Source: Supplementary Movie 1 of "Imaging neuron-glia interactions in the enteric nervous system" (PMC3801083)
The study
A technical report on live imaging of the nerve cells and glia of the gut wall. Because the two cell types lie so close together, the authors test ways of recording and analysing calcium signals so that each signal can be assigned to the right cell type.

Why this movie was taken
It accompanies the figure on primary cultures of mouse enteric neurons and glia grown together. Cells are loaded with the calcium dye Fluo4 (grey scale, brighter when calcium rises), which fills both cell types, so the dye itself does not identify them. The linked figure text describes application of the nicotinic receptor agonist DMPP (10 µM, 20 s); the file has no caption of its own, so the stimulus is inferred (the same figure also uses 75 mM potassium). Single panel, 150 frames; the frame interval and the moment of application are not given. Scale bar 20 µm.

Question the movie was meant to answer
Does calcium change in the cell bodies, fibres and other cells of the culture after the stimulus, and if so where, when and with what time course?

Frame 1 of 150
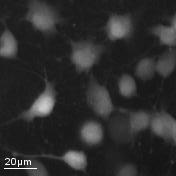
This culture brings together enteric neurons, which normally drive gut motility and secretion, and the glia that surround and support them. Both hold cytosolic calcium low by pumping it out of the cell and into the endoplasmic reticulum, but they raise it differently. Neurons depolarise and open voltage-gated calcium channels, whereas enteric glia are known mainly for releasing stored calcium through G-protein-coupled receptors, for instance when neurons release ATP. DMPP, the probable stimulus, opens nicotinic receptors, letting cations into neurons directly; a later glial rise could then report neuron-to-glia signalling.

The cells are probably at rest, since Fluo4 gives moderate, fairly even signal in most cell bodies, though a single frame cannot exclude ongoing activity. Somata about 10–15 µm across lie singly or in loose clusters. Two extend thin processes, one a single long fibre and the other several tapering branches, which suggests neurons but does not prove it. Other fibres are barely visible, as expected for thin processes holding little dye. The brightest cell need not have the highest calcium, and the large, very dim round cell amid the cluster need not have the lowest, because dye loading, thickness and focus also differ; each cell's change from its own baseline will be the useful measure.

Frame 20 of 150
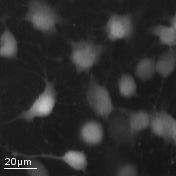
The cells keep cytosolic calcium steady: through frame 20 every soma stays within about 2% of its mean Fluo4 signal, and neither the long fibre nor the branched cell's processes carry a visible wave. The small shifts in the brightest part of the branched cell and the flickering visibility of its thin branches are within image noise and compression, so they are not evidence of local calcium signals.

One structure is not at steady state. A small swelling beside the lower cluster loses about a third of its signal above background, and a fainter one below the cluster dims too, while the somata hold. They may be clearing calcium from activity before the recording began, so the culture need not have been silent.

Elsewhere, leak into the cytosol is probably balanced by extrusion across the plasma membrane and uptake into the endoplasmic reticulum, and the stimulus has probably not yet reached the cells. Brief or small signals could still be missed, since a single action potential may barely change somatic calcium. The branched cell's high signal is a standing level rather than a passing transient, giving a usable baseline.

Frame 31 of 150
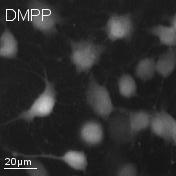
The cells are still at resting calcium as the nicotinic challenge begins. The on-screen DMPP label, absent at frame 29 and present at frame 31, confirms the stimulus that earlier notes could only infer and dates its start to about frame 30. No soma has yet brightened beyond its earlier flicker, and neither the long fibre nor the branched cell's processes carry a Fluo4 rise.

Once agonist binds, nicotinic channels open within milliseconds; depolarisation and voltage-gated calcium entry follow quickly. The lack of response therefore probably means that DMPP is still arriving through the bath or has not reached an effective concentration, rather than that the cells are insensitive. With the frame interval unknown, that delay cannot be put in seconds. The steady cells up to this point provide the baseline: early, steep rises would favour direct nicotinic activation of neurons, whereas later ones could reflect relay to other neurons or glia.

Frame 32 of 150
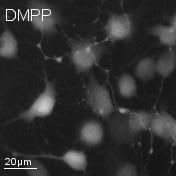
Neuronal fibres respond first: within one frame, calcium rises along a network of thin, beaded neurites while the cell bodies stay near baseline. These fibres were already there, some of their swellings faintly visible at rest, so Fluo4 is reporting calcium entry rather than outgrowth. The beads are probably varicosities, the sites along enteric axons where transmitter is released. They shine brighter than the links between them, partly because they hold more dye.

Near-simultaneous brightening across the field fits action potentials opening voltage-gated calcium channels, with DMPP exciting either the parent somata, perhaps out of view, or receptors on the fibres themselves. Thin processes have much membrane for little cytosol, so the same influx raises their calcium faster than in a soma. The bright spots over the central cell are probably varicosities crossing it, possibly contacts, not its own response. The long fibre and the branched cell remain unchanged, so the response is selective so far.

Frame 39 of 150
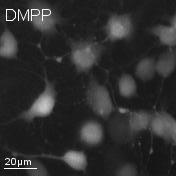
The responding axon fires in short repeats on top of a falling calcium level, while DMPP is still marked as present. After the abrupt onset at frame 32, Fluo4 steps up again at frames 35 and 37 along one continuous beaded path, over the central cell and down beside and below the lower cluster. These steps are far above baseline flicker and simultaneous along the path, so they probably report fresh bursts of action potentials. Other fibres that lit at frame 32, including the one descending from the right-hand pair, show no clear step, so more than one axon is probably active.

By frame 39 calcium is declining again: the thin links keep only about half of their first rise, whereas the larger varicosities keep more. The decline means that entry has paused or slowed, letting extrusion and uptake into stores win. Varicosities have less membrane per volume, so they probably clear later.

No soma shows a convincing rise of its own, including the long-fibre and branched cells; the small increase over one lower-cluster soma appears in a single step with the neurites crossing it. The active axons may belong to neurons out of view, and a relay to glia is not yet evident.

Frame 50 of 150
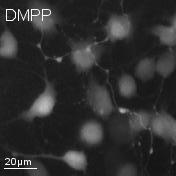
The active axons are firing repeatedly under DMPP rather than giving one response that fades. Calcium along the main beaded path jumps again at frame 41, holds or climbs slightly until frame 43, declines through frame 49, then jumps at frame 50. Each sharp rise with slower decay fits a burst of action potentials opening voltage-gated channels, then clearance by extrusion and uptake into stores; the plateau at frames 41–43 suggests that spikes continued for a few frames.

Varicosities and links on both sides of the central cell, and the beaded branch over the lower cluster, rise together each time, so they probably belong to one axon or to axons sharing a drive. The fibre descending from the right-hand pair, with small spots beneath the lower cluster, joins at frame 41 but not at frame 50, and the beads over the oval cell beneath the central cell show no comparable jump at either. At least three axons with different firing are therefore probably present. DMPP may hold the parent neurons near threshold, or excite neurons that drive them synaptically.

Each burst could release transmitter, yet no soma, including those the fibres cross, shows a clear rise of its own; release and glial relay remain undemonstrated.

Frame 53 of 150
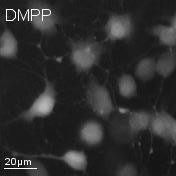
The active axons are now clearing the calcium from their latest burst, and no new burst interrupts the fall. Fluo4 drops stepwise along the beaded network at frames 51, 52 and 53: the links around the central cell and over the lower cluster lose well over half of their rise, while the larger varicosities dim less. Pumps and exchangers in the plasma membrane, with uptake into the endoplasmic reticulum and mitochondria, probably drive this, and the thin links empty first because they have so much membrane for their volume.

The fall begins straight after the single jump at frame 50, whereas the burst at frame 41 kept calcium high until frame 43, so this burst was probably briefer. The fibre descending from the right-hand pair of cells to the lower cluster barely dims over these frames: it took no part in the jump at frame 50 and is still slowly clearing its rise from frame 41, which supports a separate neuron.

No soma shows a clear rise, so a delayed glial response is not evident. The branched cell has instead dimmed by about 9% since DMPP appeared. Lower resting calcium could explain this, as could an effect of the perfusion on the dye signal.

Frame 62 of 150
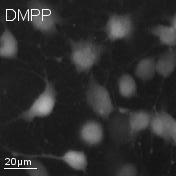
One lower-cluster soma, beside the large varicosity, starts a delayed calcium rise as the active axons fall quiet. Its Fluo4 climbs steadily from frame 58 and is about 15% above resting by frame 62, far beyond its flicker, while the neurites crossing it are fading. A gradual rise that starts more than 25 frames after DMPP and outlasts the local axonal signal is unlike the single-frame jumps of the fibres. Store release in a glial cell activated by transmitter would fit, but so would slow entry or release in a neuron; the dye cannot say which.

The beaded axon returns toward resting calcium although DMPP is still marked as present. Fluo4 falls smoothly with no new jump: the links clear with a time constant of about 3–4 frames, the large varicosity in about 7, which fits a larger volume served by relatively little membrane. Nicotinic receptors may have desensitised, sodium channels inactivated or DMPP washed out. The fibre descending from the right-hand pair finishes its slow decline too.

Most other somata do not rise. The branched cell has settled about 11% below its baseline and the round cell near it dims by about 8%, with unchanged sharpness; the cause is unknown.

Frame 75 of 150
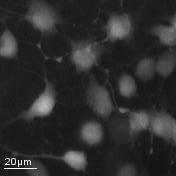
The active axon fires again after the DMPP period ends, while the lower-cluster soma keeps filling with calcium. The label disappears after frame 70, having lasted 40 frames; if it marks the 20 s application, frames are about 0.5 s apart. At frame 75, Fluo4 jumps together in varicosities and links on both sides of the central cell, up past the upper cells and down below the lower cluster. This is the same beaded path as before, so the axon was still excitable, which argues against lasting sodium-channel inactivation.

The gap of 25 frames, against 2–9 between earlier bursts, could mean a weaker drive. Residual DMPP, recovery of nicotinic receptors as agonist falls, continuing synaptic input or spontaneous firing could each trigger it. The fibre descending from the right-hand pair does not join in, supporting a separate neuron.

The soma beside the large varicosity has climbed smoothly through the axon's silence to about 30% above resting by frame 73, before the new burst. Crossing fibres cannot explain a rise made while they were dim, so the cell itself is probably responding. Its right-hand neighbour has begun a slower rise, about 7% so far. This timing is what delayed neuron-to-glia signalling would give, but it does not prove it.

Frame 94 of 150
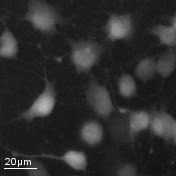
The beaded axon clears its calcium, then fires twice more well after the DMPP period. Fluo4 in the links falls steeply by frame 78, and the varicosities fade to their dimmest at frame 86. The same path jumps at frame 87 on both sides of the central cell and again at frame 90, before the whole path dims by frame 94. The links rise less at each step than at frame 75, which probably means fewer action potentials per burst. The return to a 3-frame interval after a 12-frame pause shows that the firing is irregular rather than simply weakening. Residual agonist, synaptic input or firing that DMPP set going could sustain it. Spots over the central cell return and fade with the axon, supporting crossing varicosities.

The two adjoining lower-cluster somata keep raising their calcium. The one beside the large varicosity is about 50% above resting by frame 94 and its right-hand neighbour about 16%. Both climb nearly smoothly whether the axon is bursting or silent, so neither follows each burst; their slow time course suggests sustained store release or entry, in glia or in neurons. Most other somata, including the long-fibre and branched cells, show no comparable rise.

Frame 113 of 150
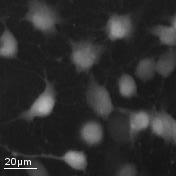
The lower-cluster soma beside the large varicosity reaches the top of its slow calcium rise just as the beaded axon falls silent. Its Fluo4 levels off around frames 110–113 at about 65% above resting, and its right-hand neighbour has climbed to about 23%. The somatic rise goes on while the neighbouring varicosity fades, so it is not spill-over from the axon. Store release continuing after the trigger, or sustained calcium entry, could carry it. A smaller cell above the cluster has risen about 14%, mostly since frame 94, and the upper-right cell about 8%, so slow late rises are not confined to one cell. A delayed glial response would fit, but no marker identifies these cells.

The beaded axon returns toward resting calcium with no new burst. The thin links and the small varicosity below the lower cluster are almost lost by about frame 100, whereas the large varicosities fade until about frame 107 and are faint by frame 113. That order again fits slower clearance from larger volumes. Residual DMPP has probably washed out, or the drive it started has died away, yet an earlier pause of 25 frames ended in another burst, so this silence does not prove that firing is over.

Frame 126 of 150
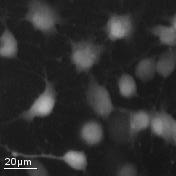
The long-fibre cell, unchanged by the first bursts, now raises calcium in its process. From about frame 114 the swelling at the far end of the fibre brightens, roughly doubling its signal above background by frame 124. The fibre follows: the stretch next to the soma reaches half its rise about 4 frames after the swelling, and the soma then begins a small rise. This gradual change over about 10 frames, spreading toward the cell body, is unlike the single-frame jumps of the beaded axon, so a slow calcium wave or entry at the far end that spreads inward is more likely than a brief burst of spikes. The trigger is not visible.

The soma beside the large varicosity has passed its peak and is clearing calcium from about frame 117, down to about 44% above resting by frame 126. Its right-hand neighbour does the opposite, stepping up around frames 117–119 to reach about 35%. Their opposite directions rule out bleaching or a general focus shift and show separate responses, perhaps passed from one cell to the next, though neither is identified as neuron or glia.

The beaded axon stays quiet, about 36 frames after its last burst, with its calcium near the pre-stimulus level.

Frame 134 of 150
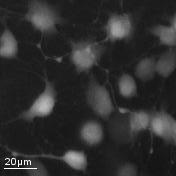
The beaded axon fires again, in two bursts, nearly 60 frames after the DMPP label disappeared. Fluo4 jumps along the path at frame 128, decays through frame 133, then jumps again at frame 134. The links light up together on both sides of the central cell, up past the upper cells and down below the lower cluster. The second jump is slightly smaller than the first; it reaches a higher level in the large varicosities only because they had not finished clearing, so calcium is summing rather than the bursts growing stronger.

The drive had therefore not ended with the long silence. Lingering excitability or synaptic input could explain such late firing, but so could spontaneous activity: a silence of 38 frames is longer than the roughly 30-frame baseline, so that baseline was too short to exclude it. The fibre descending from the right-hand pair again stays out.

The slower signals continue independently. The soma beside the large varicosity clears to about 34% above resting, its right-hand neighbour climbs to about 42%, and the long fibre dims from its peak while its own soma reaches a small rise of about 4%. None jumps with the axon, so none is clearly its parent.

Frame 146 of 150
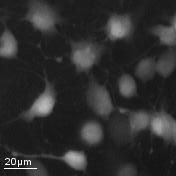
The beaded axon clears its calcium and then fires a third burst in this late cluster, so its renewed activity is sustained rather than an isolated event. Fluo4 falls from frame 134 until the links nearly vanish by frame 140, then jumps at frame 142 in varicosities and links along the same path and fades again by frame 146. The steep rise and slower decay again fit spike-driven calcium entry followed by extrusion and uptake.

Bursts at frames 128, 134 and 142 lie 6–8 frames apart, within the 2–9-frame spacing under DMPP. The neuron therefore seems to fire in clusters separated by long silences, from intrinsic excitability or synaptic input; residual DMPP seems less likely this late.

Fine mottling over the lower-cluster soma appears with the bursts and smooths out between them, so thin active neurites probably cross it; its underlying slow signal is separate and keeps falling, to about 24% above resting. The right-hand neighbour goes on rising, to about 54%, with no step at each burst. One cell thus clears while the next still fills, which fits independent or sequential slow responses. Glial relay remains possible but unproven without cell identity. The long fibre's process continues to dim.

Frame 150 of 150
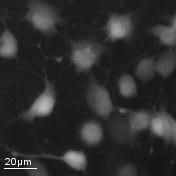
The beaded axon fires a fourth burst in its late cluster and is clearing calcium again as the recording ends. Fluo4 jumps within one frame, at frame 147, on both sides of the central cell, up toward the upper neighbour and down below the lower cluster. The links fade sharply by frame 148 and further by frame 150, while the larger varicosities dim but persist. This burst follows the last by only 5 frames, so the clustered firing continues; what drives it, and whether it outlasts the movie, remain unknown.

The right-hand soma of the lower cluster ends at its highest calcium, about 54% above resting and levelling off, while the one beside the large varicosity is still about 23% above resting after its earlier peak. The long-fibre cell's process has lost most of its late rise.

Across the movie two kinds of signal coexist: abrupt, repeated entry in thin neurites that begins with DMPP and recurs long after, and slow rises in a few somata and one long process that begin much later. The active axon's parent is probably out of view. The slow rises make a relay to other cells plausible, but neither glial identity nor a causal link is demonstrated.

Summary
Enteric neurons turn action potentials into calcium entry through voltage-gated channels, then clear it by extrusion and uptake into stores. The somata were steady through frame 31. DMPP, labelled from frame 31 to 70, probably opened nicotinic receptors, and at frame 32 calcium jumped along beaded neurites. The main axon fired again at frames 35, 37, 41 and 50, then after the label at 75, 87 and 90, and, after 38 quiet frames, at 128, 134, 142 and 147. Thin links cleared in about 3–4 frames and large varicosities in about 6–8, probably because links have more membrane per volume.

A few cells responded slowly and late. The lower-cluster soma beside the large varicosity rose from frame 58, peaked about 65% above resting around frames 110–116 and was clearing at the end. Its right-hand neighbour rose from about frame 61 and reached about 54%. The long-fibre cell's process roughly doubled its signal between frames 114 and 124. The branched cell did not rise; it dimmed by about 11% during DMPP.

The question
The movie answers where and when well, and which cell type not at all. Calcium changes first in fibres, within one frame of the label, with decays of a few frames and repeats until the end. Cell bodies that rise do so gradually, from 25 or more frames after DMPP: two lower-cluster somata clearly, and the small cell above them and the upper-right cell by about 15%. The long process rises later still. If the 40-frame label marks the 20 s application, frames are about 0.5 s apart, so the first somatic rise starts about 13 s after the fibres and takes some 25 s to peak. Fluo4 cannot say whether these cells are neurons or glia, and the late signals cannot be securely attributed to DMPP.

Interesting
First, the beaded axon fires in clusters separated by long silences, the last well after DMPP. This could reflect lasting excitability, synaptic drive or spontaneous firing. I am confident of the clusters, not the cause; longer baselines, vehicle controls, and washout with hexamethonium or tetrodotoxin would help.

Second, the two lower-cluster somata rise slowly beside active varicosities, one clearing as the other still climbs. Neuron-to-glia signalling could explain this: in the mouse submucosal plexus, nerve stimulation evoked delayed glial responses when VPAC2 receptors were blocked, and glial responses to a VPAC1 agonist needed P2Y1 receptors (PMC5403822). Slow neuronal calcium release is an alternative; crossing neurites are not, since the rise continued while they were silent. I am sure of the rise and unsure of its meaning. Later staining for HuC/D and GFAP or S100, and P2Y1 blockade, could test it.

Third, the fibres belong to at least three firing groups. The fibre descending from the right-hand pair, with spots beneath the lower cluster, fires at frames 32 and 41 only, and beads over the oval cell jump only at 32. They probably belong to separate neurons with different receptors or inputs. I am fairly sure of the separation; dye filling or local DMPP puffs with paired traces could test it.

